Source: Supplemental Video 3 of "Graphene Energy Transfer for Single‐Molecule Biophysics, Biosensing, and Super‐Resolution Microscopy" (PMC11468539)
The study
The authors place dye-labelled DNA origami structures on graphene-coated glass coverslips. Graphene quenches a nearby dye depending on its distance, so brightness or fluorescence lifetime reports height above the surface. There are no cells.

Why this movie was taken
It belongs to the single-molecule tracking test. An L-shaped DNA origami carries a flexible DNA pointer labelled with the dye Cy3B, which can transiently hybridise to short protruding strands placed at different heights and lateral positions. It was imaged by TIRF. The movie is a reconstructed 3D plot, not a raw image: x and y come from fitting the point-spread function, z from intensity. Axes are in nm (about 0 to 40). Point colour gives time (bar, 0.0 to 18.9 s); small blue dots on the box faces are projections; the red dot is probably the current localisation (not stated).

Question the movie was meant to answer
Where is the pointer's dye localised in three dimensions over time, and how are its positions distributed?

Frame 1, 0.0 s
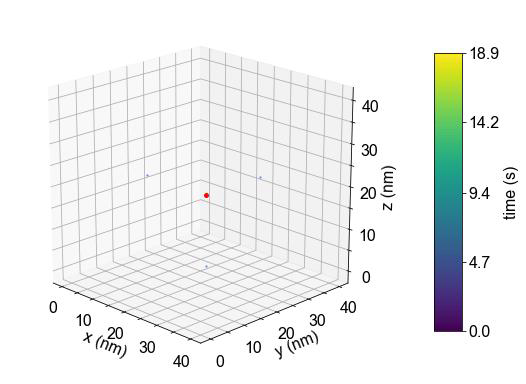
The system is a single-molecule DNA machine, with no cells. A rigid, L-shaped origami stands on graphene and carries a flexible DNA pointer tipped with the dye Cy3B. The pointer normally diffuses on its tether until it base-pairs with one of several short protruding strands. The few base pairs then melt thermally, freeing the pointer to bind again, so its motion should appear as dwells at preferred positions separated by quick transfers. Graphene acts as the height sensor: it takes up the dye's excitation energy without emitting light, and in other work this quenching falls steeply with distance (roughly the inverse fourth power, half-quenched near 18 nm). Brightness therefore gives z, while the fitted spot centre gives x and y. The experiment asks whether the pointer's docking positions can be resolved in three dimensions.

At time zero, the first localisation puts Cy3B about 15 nm above the graphene, judging from its wall projections, and near the middle of the lateral range. The dye is thus probably substantially quenched but still readable, in the range where small height changes alter brightness strongly. The pointer may be docked on a strand, but one point cannot distinguish a bound state from a freely fluctuating one averaged over the exposure; repeated localisations must show that.

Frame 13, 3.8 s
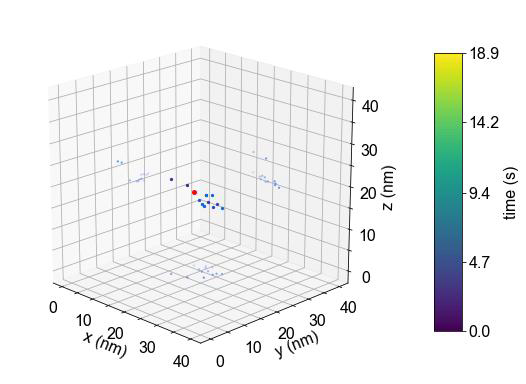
The pointer spends most of this interval at one low level, which supports it being held by base-pairing near where it started. Within the first second, though, Cy3B gives two localisations about 5 nm higher (21–22 nm) and 6–7 nm to one side along y, and all later points return to roughly 15–17 nm. The pointer therefore probably visited a second, higher protruding strand before re-binding the lower one for about 3 s. With only two points, a brief unbound spell averaged over the exposure would look similar.

The low group spreads by several nanometres laterally but stays narrow in height. That fits a fixed docking height: graphene quenches Cy3B more strongly there, leaving fewer photons to fix its centre, whereas brightness still reports height sensitively. The flexible tether may add some of the lateral spread. The latest localisation lies at the edge of this group along x, but at the same height and with no shift along y toward the earlier excursion, so it gives no sign of release.

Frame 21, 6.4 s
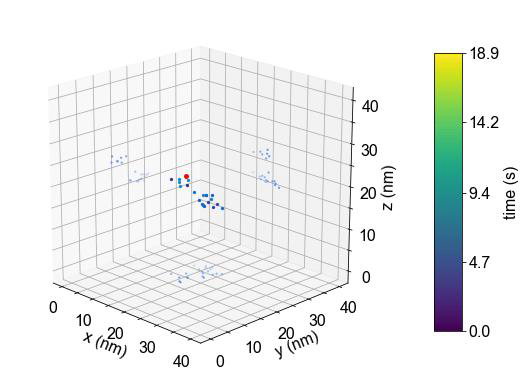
The pointer has let go of its lower docking strand and now dwells at the higher one, as expected when the few base pairs melt and the freed tether soon hybridises elsewhere. It first stayed low for three more localisations, confirming that the point at 3.8 s was not a release. Cy3B then gave five consecutive localisations near 22–23 nm, where the brief early excursion had been.

That return makes a real second binding site more likely than an unbound spell averaged over the exposure. The two sites also separate laterally by about 6 nm, mostly along y, so brightness and fitted position both distinguish them. The last low point is only slightly raised (about 18 nm) and none lies midway, suggesting that the pointer crosses the gap within about one localisation interval. It has stayed at the upper site for about 1.5 s so far. Its scatter there probably reflects photon noise and tether flexibility: the latest point is a few nanometres toward the lower site along y but at unchanged height, so it gives no sign of another strand or of release.

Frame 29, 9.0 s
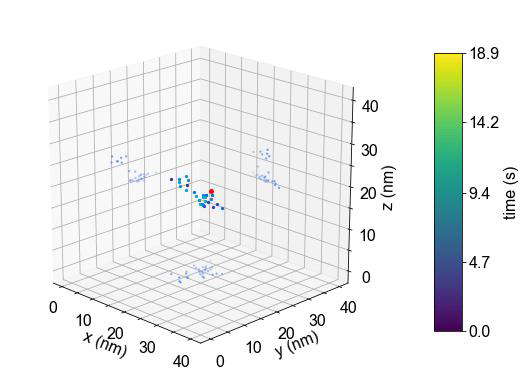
The pointer has melted off the upper strand and re-paired with the lower one, so docking is reversible in both directions. The release came right after 6.4 s: the first new localisation lies about midway between the sites, both in height (18–19 nm) and along y, and the seven that follow all fall at the lower level (about 16–17 nm). This upper dwell therefore lasted about 1.5 s, and the pointer has since stayed low for about 2 s.

The midway localisation is what an exposure shared between the two sites, averaging the transfer, would give, although a brief unbound spell would look similar. The latest point looks raised, but it has shifted about 5 nm along y, away from the upper site, at unchanged height, so it gives no sign of another release.

The renewed low cluster overlaps the earlier one, as expected for a fixed strand on a rigid origami. It also argues against photobleaching or drift as the cause of the brightness changes.

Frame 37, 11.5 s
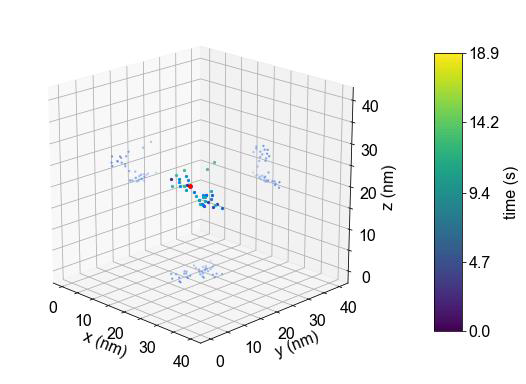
The pointer has melted off the lower strand again and returned to the upper one, its second sustained stay there, which strengthens the case for a fixed docking site. After 9.0 s Cy3B gives one more localisation at the low level, so that dwell lasted about 2.4 s. Four new ones then fall in or beside the earlier upper group by 10.6 s.

Next, two localisations land only about 1–2 nm above this group but some 8 nm away along y. A nearly unchanged height with a large lateral shift suggests less quenched dye at another position, possibly a third protruding strand, although a brief unbound spell or poor fits would look similar with so few points. The latest localisation lies back at the edge of the upper group, so the pointer has probably re-paired there, and the detour lasted under a second.

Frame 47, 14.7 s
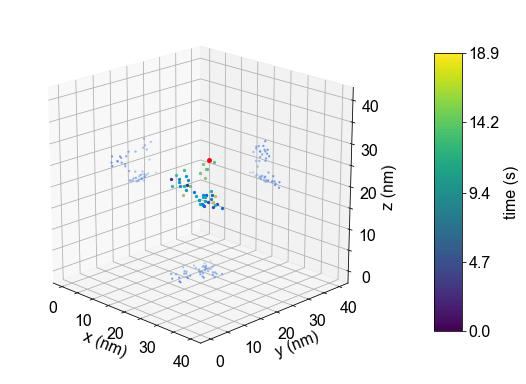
The pointer now appears to use a third docking strand, so the excursion noted at 11.5 s was probably the start of repeated visits there. By 12.8 s, Cy3B has given four consecutive localisations in or beside that position, for about 1.2 s. The single upper-site point at 11.5 s therefore may not have been a lasting re-pairing.

This group shares the height range of the upper site (about 20–25 nm) but lies about 8 nm away, mostly along y, and nearly above the lower site. Fitted position separates it from the upper strand, and reduced graphene quenching separates it from the lower one. The study's supplement describes 'up' and 'low' strands that differ only in height and a 'mid' strand about 5.4 nm to the side, so this third site is probably 'up' and the one called upper so far is probably 'mid'.

The pointer then melted off and reached the lower strand at 13.1 s. It gave five low localisations in a row, a stay of about 1.5 s, before the latest point returned to the third group. One of these five lies several nanometres aside along x, but at the low height, so it is probably a scattered fit of the lower site. Returning to the same place makes a randomly fluctuating, unbound pointer less likely, although this group's scatter remains broad.

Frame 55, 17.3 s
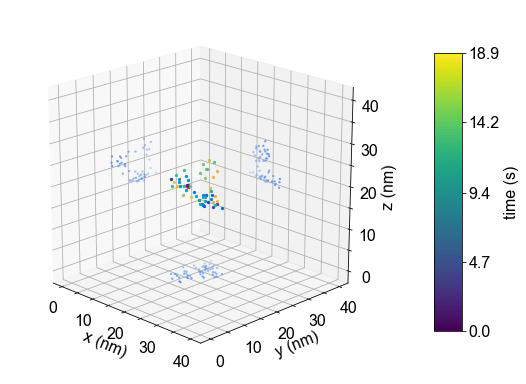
The pointer went through all three docking positions in under 3 s, as expected when each short duplex melts thermally and the freed tether samples every strand within reach. After one localisation at about 18 nm, just above the lower site, Cy3B gave two more in the third group, then a single one at the lower site by 16.0 s. It then crossed to the upper group, where the last three localisations, including the current one, lie. Each stay here lasted about a second or less, shorter than the early low dwell. Random melting alone can produce such variation.

Two new localisations fall between groups: the early one between the third and lower positions, and one at 16.3 s on the way from lower to upper. They probably averaged a transfer within one exposure, although poor fits or brief unbound spells are possible, and the single low point is too brief to prove pairing there. The returns to the third and upper groups support three fixed strands, with no clear sign of drift or photobleaching.

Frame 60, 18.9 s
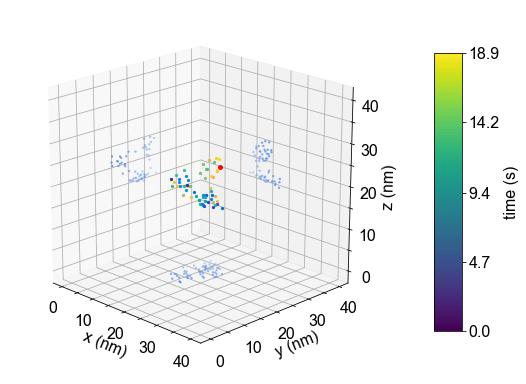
The pointer has melted off the upper strand and re-paired at the third position. The move took no more than about one localisation interval, with no point caught at the lower site or between. All five new localisations, including the latest, fall in that group, so this stay has lasted about 1.5 s. This return further supports a third docking strand.

The new points overlap the earlier ones, extending the group by only about 1 nm toward larger y, and their tops reach about 25 nm. Over the trace this site averages about 1 nm higher than the upper one (23 against 22 nm), too small a difference to separate the two by height alone. Drift is an unlikely cause of the scatter, because the recent upper-site localisations did not shift in the same direction. Photon noise and tether freedom probably account for it.

Over the whole trace so far, Cy3B occupied the lower site most (about 28 of 60 localisations, against about 15 and 14 at the upper and third), with only a few points between groups. Quick transfers between dwells would produce this distribution, although one short trace cannot establish relative binding strengths. The dye is still being localised, so photobleaching has not cut the trace short.

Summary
A rigid L-shaped DNA origami on graphene carries a flexible DNA pointer that pairs briefly with short protruding strands, melts off thermally and pairs again. Graphene quenches the pointer's Cy3B more strongly when it is closer, so brightness gives height while the fitted spot centre gives lateral position. The pairing itself is inferred from where localisations cluster.

Apart from a brief early excursion to the upper site, the pointer stayed at a lower site (about 15–18 nm) for roughly the first 5 s. By 6.4 s it dwelt at an upper site (about 20–23 nm), some 6 nm to the side, and by 9.0 s it was back low. It was at the upper site again by 10.6 s, then first reached a third position (about 20–25 nm), nearly above the lower site. From 11.5 to 14.7 s it used the third site and then the lower one from 13.1 s for about 1.5 s. It visited all three by 17.3 s, then went straight from upper to third, where the remaining localisations lie, with Cy3B still emitting. Each localisation covers about 0.3 s, so on the plot's own 18.9 s scale events fall up to about 0.9 s earlier than the labels.

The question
Cy3B was localised within a region roughly 9 nm wide in x, 14 nm in y and 15–25 nm above the graphene, in three groups that the pointer left and revisited. Of 63 localisations, about 28 are at the lower site, 15 at the upper, 17 at the third and 3 between. The group centres lie near 16, 22 and 23 nm in height. Height separates lower from third, which are only about 2 nm apart laterally, and lateral position separates third from upper, about 8 nm apart but only 1 nm different in height.

The study's supplement describes 'up' and 'low' strands that differ only in height and a 'mid' strand about 5.4 nm to the side. The third site is therefore probably 'up' and the upper site 'mid'. The study's two other tracking movies show groups in similar positions. The movie thus answers both parts of the question for this molecule, but one short trace cannot give relative binding strengths, and the plot shows no localisation errors.

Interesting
1. The pointer used the third position only after about 10.6 s, then repeatedly. Shuffling the order of the observed dwells gives so late a first visit about 3% of the time, but this was noticed afterwards, in one trace. One of the other movies reaches all three positions within its first few seconds, while the other first settles at its lower site only late, so no fixed order is apparent. Chance is the simplest reading; late accessibility of the strand is possible, at low confidence. Longer traces from many origamis would decide.

2. Few localisations lie between groups, so transfers are probably faster than the sampling interval. The tether may keep the pointer close enough to re-pair quickly after melting, or a neighbouring strand may displace it directly. I am fairly confident that transfers are fast, but not of the mechanism. Faster imaging and removing one strand at a time could separate these: direct displacement predicts longer dwells at the remaining sites.

3. The lower group is broad laterally but narrow in height (standard deviation 0.6 nm), whereas the third is tighter laterally but scatters more in height (1.6 nm); the upper is between in height (1.1 nm). Photon statistics alone predict this pattern: farther from graphene the dye is brighter, so its centre is better fixed, but brightness changes less with height, and precision there is known to drop (PMC10006205). Assuming half-quenching near 18 nm, counting noise predicts height scatter in the ratio 1 : 1.9 : 2.2 for lower, upper and third, against 1 : 1.7 : 2.5 measured. Extra tilting of the third duplex is not needed, though not excluded. Comparing with a permanently bound dye would test this.

